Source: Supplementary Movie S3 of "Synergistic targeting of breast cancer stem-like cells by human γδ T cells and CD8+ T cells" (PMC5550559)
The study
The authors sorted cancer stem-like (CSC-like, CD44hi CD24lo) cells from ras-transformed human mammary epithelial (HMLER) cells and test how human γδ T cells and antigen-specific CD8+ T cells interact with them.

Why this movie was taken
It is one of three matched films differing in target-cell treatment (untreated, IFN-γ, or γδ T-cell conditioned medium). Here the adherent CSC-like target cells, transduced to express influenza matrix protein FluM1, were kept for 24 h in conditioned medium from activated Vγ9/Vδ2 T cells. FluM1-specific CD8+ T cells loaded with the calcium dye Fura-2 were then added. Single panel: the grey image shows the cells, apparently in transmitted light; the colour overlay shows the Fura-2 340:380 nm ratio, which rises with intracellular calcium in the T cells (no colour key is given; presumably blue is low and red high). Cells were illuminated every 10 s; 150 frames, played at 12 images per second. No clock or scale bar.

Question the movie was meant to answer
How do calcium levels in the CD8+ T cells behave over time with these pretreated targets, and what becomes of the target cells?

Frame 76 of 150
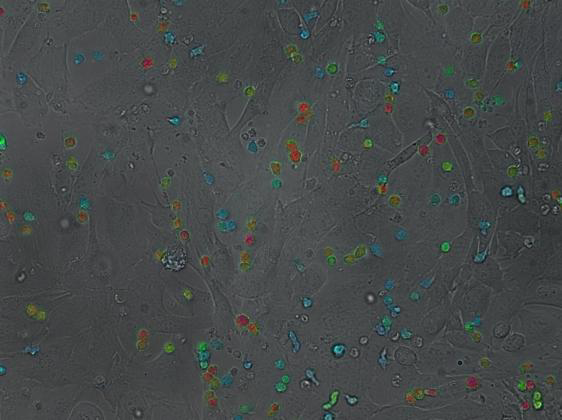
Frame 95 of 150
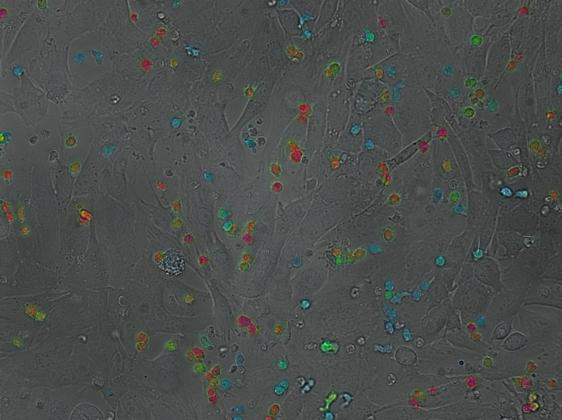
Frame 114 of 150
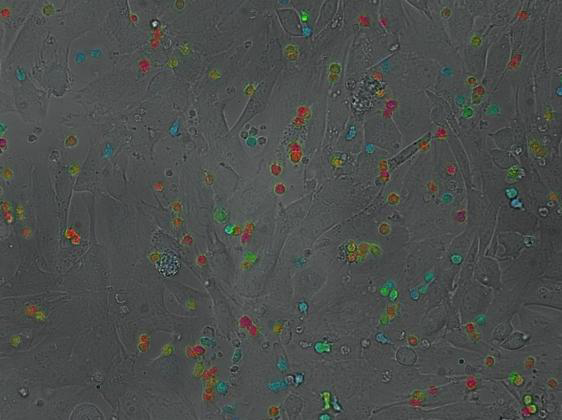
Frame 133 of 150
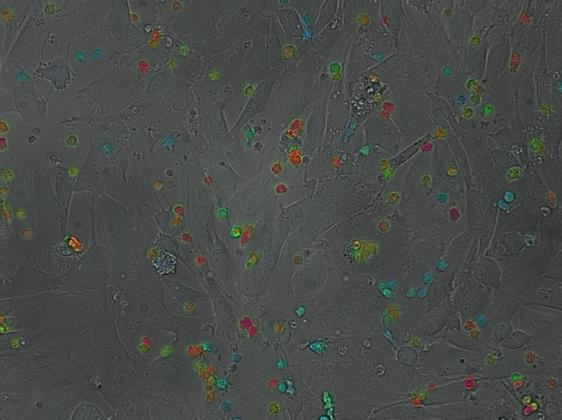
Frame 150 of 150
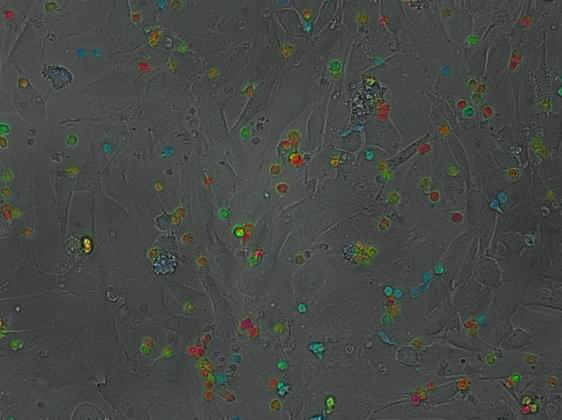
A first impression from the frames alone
One settled T cell may oscillate slowly, with three high episodes about three minutes apart. This T cell sits low to intermediate around frames 86-103. It then reads high near frame 107, intermediate at 111-120, high near 124-128, intermediate at 132-137, high near 141-145 and intermediate again at 150, while barely moving. The notes describe transients and plateaus but no repeating rhythm. If each frame is 10 s, peaks lie roughly 17-20 frames apart. Calcium oscillations are known in T cells and come from feedback between store release, CRAC entry and pumps. A slow rhythm could mean weak or repeatedly renewed antigen contact, and can drive transcription factors differently from a plateau. Nearby very high cells do not change with it, so global illumination is an unlikely cause. The sheets skip frames, so the true period could be shorter.

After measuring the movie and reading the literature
One T cell pulses calcium three times
One human killer T cell that had stopped moving raised its calcium signal three times about three minutes apart, which is too few pulses to prove a slow rhythm; a few other T cells in these films pulse more regularly about once a minute, and such pulsing is already known in T cells.

The rhythm claim does not pass its main test. Among settled cells, those with three evenly spaced rises number 2 of 116 in this film, 1 of 55 in the untreated film and 6 of 91 in the IFN-gamma film, no more than random peak placement gives (3.4, 1.1 and 6.2). Contact dose and CRAC block were not varied and raw 340/380 images are unavailable, so the cause cannot be tested.

The three rises themselves are real in the recording. The cell, at about (222,214), is one continuous track from frame 34, and during frames 103-150 its centre stays within about 5 pixels. Frame by frame it is blue-teal until 102, red at 105-107, green by 113-119, deep red at 125-129, green at 131-138, red at 143-145 and green at the end. Peaks lie 19-20 and 18 frames apart, about three minutes. A neighbouring very-high cell stays flat, the mean of 72 settled cells barely changes, and no other cell takes its place.

Three peaks give only two intervals. The cell's autocorrelation beats simple correlated noise at p 0.012, but the cell and window were chosen after looking, among 116. Random pairs of slow intervals match about as well 14% of the time.

The same survey can find rhythm. Runs of four or more even peaks, about six frames (one minute) apart, occur in 4 of 91 cells in the IFN-gamma film (p 0.015), 1 of 116 here (not above chance at that threshold) and 0 of 55 untreated. The four hold high calcium first and then break into large cycles. Against making much of this: one of the four fails the noise test (p 0.20), some show weak synchrony (lowest p 0.034), and late periodic cells do not differ between treated and untreated films (10 of 131 versus 1 of 34, p 0.46). There is one film per condition.

The best reading is ordinary repetitive calcium signalling. Weak or renewed contact is a guess. The coloured footprint shrinks as the index rises in all seven oscillating cells checked; the grey outline of the nominated cell does not cycle, so a focus or shape effect is unlikely but not excluded. The colour index is only an ordinal stand-in for the ratio.

The paper plots only the field-average ratio (Figure 5e), which hides single-cell cycles. The nearest opened work shows sustained versus oscillating calcium in CAR T cells on tumour monolayers; oscillations are also reported in T cells joined to B cells and stimulated Jurkat cells. Only the cell setting is new.

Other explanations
(1) Irregular repeated transients that happen to be evenly spaced: favoured, about 0.6. For: survey at chance level, two intervals. Against: similar last two episodes and AR(1) p 0.012 (uncorrected). (2) Renewed antigen contact driving each episode (a cause, compatible with either timing): untestable; the contact face is not visible, though the centre moves 5 px or less. (3) Lamp or display drift: under 0.03 for this cell; neighbours flat, population mean varies by 0.005-0.011 in the three films. (4) Cell exchange or overlap: under 0.05; one isolated cell in every frame, the bright green neighbour about 15 px away. (5) Focus or shape change altering the ratio: about 0.07, not excluded. The coloured footprint shrinks when the index is high (r -0.85 here; -0.47 to -0.85 in all 7 oscillators checked) and local contrast correlates at +0.47. A display mask losing 380 nm signal is a guess. The grey outline contracts once (about 118-126) and stays compact through the low phases at 133 and 149.

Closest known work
Nearest: PMC12955994 (opened, passages). Same: T cells on adherent tumour cells, sustained flux with accessible antigen and oscillating flux without. Differs: CAR T cells, Fluo-4, variance measured; no period in the passages read. PMC10641176 (opened, passages): anti-CD3 Jurkat oscillations with Fura-2, slow CRAC-driven and faster store-driven forms; no target cell. PMC7084896 (opened, passages): Fura-2 oscillations in 13 of 17 murine D10 T cells conjugated with B cells, 0.036 Hz (about 28 s). PMC2602975 (opened, passages): thapsigargin-induced Jurkat oscillations. PMC9942117 (opened, passages): T cells integrate light-imposed repeated calcium signals. Left as new: only the setting, human FluM1-specific CD8+ T cells on CSC-like breast targets, and a possible late switch from plateau to about 60 s cycles in a handful of cells.

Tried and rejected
Two wrong candidates were examined first: (250,257), slow and stacked on a neighbour, and (189,305), cycling about every 6 frames late (AR(1) p under 0.001, but below the survey's peak threshold). Population excess of slow rhythmic cells: tested, none in any film. Treatment effect on late periodicity: tested, none (p 0.42 for S2 versus S1, 0.46 pooled). Lamp or codec origin of the 6-frame rhythm: population mean flat, but S2 pair correlations run up to 0.59 in one window and 0.43 in another, so it is unlikely rather than excluded. Calcium-linked shape change: not separable from a display effect. One script failed and was rerun. Automatic tracks were hand-viewed frame by frame only for the nominated cell and its neighbours; other oscillators were checked as traces.

